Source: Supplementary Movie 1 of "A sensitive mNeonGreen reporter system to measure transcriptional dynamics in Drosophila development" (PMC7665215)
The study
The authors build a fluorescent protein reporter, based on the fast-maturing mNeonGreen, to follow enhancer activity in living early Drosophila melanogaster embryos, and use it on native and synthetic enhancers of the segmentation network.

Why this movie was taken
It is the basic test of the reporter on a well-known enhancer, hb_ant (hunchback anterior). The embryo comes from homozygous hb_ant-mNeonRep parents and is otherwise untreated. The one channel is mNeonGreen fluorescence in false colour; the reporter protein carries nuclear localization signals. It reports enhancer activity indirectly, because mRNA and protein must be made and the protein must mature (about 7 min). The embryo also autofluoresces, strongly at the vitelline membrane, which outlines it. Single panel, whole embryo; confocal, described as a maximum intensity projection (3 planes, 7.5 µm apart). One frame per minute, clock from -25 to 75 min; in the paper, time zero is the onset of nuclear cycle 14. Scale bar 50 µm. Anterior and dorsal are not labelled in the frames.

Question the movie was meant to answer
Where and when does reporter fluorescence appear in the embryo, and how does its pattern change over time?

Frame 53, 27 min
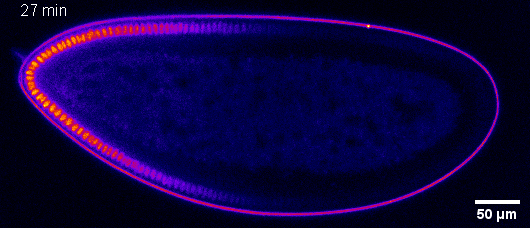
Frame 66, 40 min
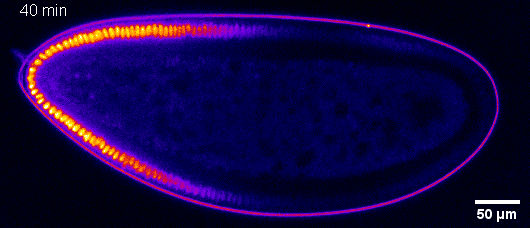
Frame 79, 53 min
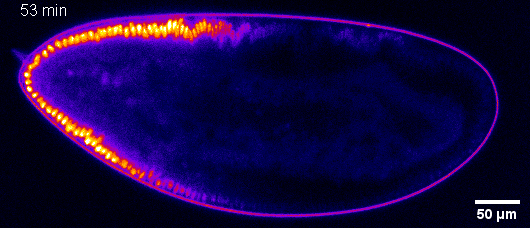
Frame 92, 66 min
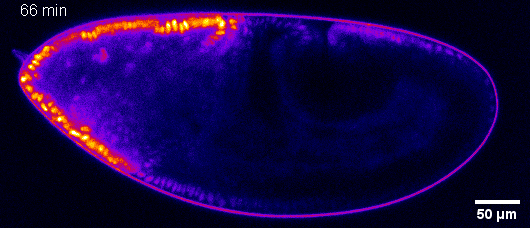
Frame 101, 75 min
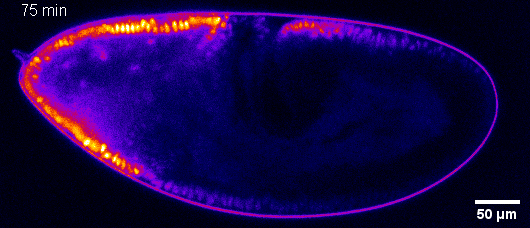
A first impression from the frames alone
Discrete bodies in the anterior yolk acquire reporter while yolk farther back shows none. Frames show a few rounded spots in the anterior yolk from about 32-37 min that brighten steadily, while earlier anterior granules dim. Yolk nuclei are known to remain inside the yolk after the blastoderm forms. Inference: they import NLS-reporter diffusing from the cortex, or they transcribe it themselves in a Bicoid-dependent way. The spots keep brightening around and after closure of the blastoderm cells, which makes local expression or residual access to cortical cytoplasm worth testing. It would show whether interior nuclei read the same positional signal.

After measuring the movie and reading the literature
Reporter glow in bodies inside anterior fly yolk
From about 36 minutes into nuclear cycle 14, a few round bodies inside the front of the yolk glow in both strong-reporter embryos filmed and not in the one weak-reporter embryo; they are probably yolk nuclei, but no DNA or RNA marker was imaged, so neither their identity nor the source of the glow is tested.

No DNA or nascent-RNA signal was imaged in the yolk, so what the bodies are, and where their reporter comes from, is untested. What is seen is narrower: reporter-like bodies deep in the front yolk in 2 of 2 strong-reporter embryos and 0 of 1 weak one.

The fly blastoderm encloses a yolk sac that keeps nuclei of its own. In hb_ant, after converting false colour to intensity, no deep body passes threshold in sampled frames from 0 to 30 min. One appears in the front fifth at 36 min and three by 42-48; more follow at 20-40% of length from 51 min, and none behind 40% between 36 and 75 min. They lie 44-58 um deep and drift forward. 'Steady brightening' holds for 1 of 3 tracked bodies, and only to 51 min: A rises from 10 to 25 units, then levels off; B stays at 8-12; C peaks at 45 min and is lost. Only three planes were imaged, so depth movement colours each curve, and ventral cells enter from about 55 min.

Kr_CD2 shows the same from 36 min, brighter, but also has 2-5 peaks at mid-length from 67 min, so late bodies are not strictly anterior. Bcd3 shows none in front, and its front yolk dims. The early anterior granules occur in all three embryos before reporter, and dim. Autofluorescence is therefore unlikely, although isolated granule peaks do cross threshold elsewhere. Bcd3 says nothing on mechanism: proportionate bodies would be undetectable.

Yolk nuclei holding reporter is the best reading, about 75%, by inference. Dropped-out nuclei or early internal cells remain. Import from the cortex (about 60%) is favoured slightly over local transcription (about 40%): yolk background rises with the bodies, though some may be scatter, and one paper argues the yolk resists Bicoid (PMC5626467). The body-to-background ratio differs between reporters, 1.5 against 2.3 at 51 min, leaning the other way, but on one embryo each. Reporter mRNA lasts 35 min, so late brightening is not continued transcription.

The source paper measures only the cortex and calls yolk signal autofluorescence; Figs 1-4 and Supp Figs 2, 8 and 10 were viewed. The nearest opened result is interior nuclei of much earlier embryos concentrating Bicoid and transcribing Kr (PMC4786422). New here is only the cycle-14 yolk signal, in two embryos. It is modest, and worth one RNA experiment.

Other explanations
1. Cortical nuclei that dropped out of the blastoderm (about 12%). For: few, same reporter. Against: the bodies emerge in place about 50 um deep, not as bright objects leaving the cortex; entry from outside the 3 planes cannot be excluded.
2. Internalised cells (about 10% for bodies at 36-50 min; likely for many ventral ones after 55 min). For: ventral cells visibly enter from about 55 min. Against: first bodies precede the dorsal folding seen near 49-53 min.
3. Autofluorescent yolk granules (about 2%). For: single threshold peaks also occur in Bcd3 posterior yolk and early frames. Against: those do not grow; front granules dim; Bcd3 front shows none.
4. Scatter, false colour or repeated frames (about 1% for bodies). Against: compact, trackable, no repeated frames. Scatter stays plausible for the diffuse glow.
5. Already labelled bodies moving into the 3 planes (contributes to any single curve, not given a share above): bodies drift, C in hb_ant and A in Kr_CD2 fade or are lost.
Position: under the weak late posterior hb_ant stripe no body is seen; under the central Kr_CD2 stripe none until 67 min, then 2-5 peaks. This fits uptake, local expression or moving cells.

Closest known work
Nearest opened: PMC4786422 (passages). In pre-syncytial embryos deep interior nuclei concentrate Bicoid in a front-high gradient and transcribe Kr at a Bcd-influenced position. Same: interior nuclei can read Bicoid. Left as new here: live reporter signal in anterior yolk bodies in cycle 14, in 2 embryos, nuclear identity and transcription unproven.
PMC5626467 (passages opened): the inner yolk is argued to be non-permissive for Bicoid movement; counts against easy local Bcd input.
PMC9232161 (passages opened): yolk nuclei recognised by sisA in single-nucleus data and removed as uninformative for pattern.
PMC6828711 (abstract only): Laminin genes expressed in yolk among other tissues.
Older reports of gap gene products in vitellophages are recalled, not tested. Ten searches found no hb_ant or Kr_CD2 reporter in yolk nuclei; older literature is poorly covered.

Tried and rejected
First embryo mask failed, replaced by a convex hull. MS2 movies could not test yolk transcription. Body-to-background ratio kept only as a weak lean. Bcd3 absence cannot separate uptake from local expression: with cortex near 19 units, proportionate bodies would fall below the 6.8 limit. Its use against autofluorescence stands. Bodies after 55 min not used for the claim, as cells are entering. Backward tracks before about 33 min, Kr_CD2 body B before 48 min and body A after 57 min rejected as unreliable; the printout of Kr_CD2 body C was cut off and is not used.

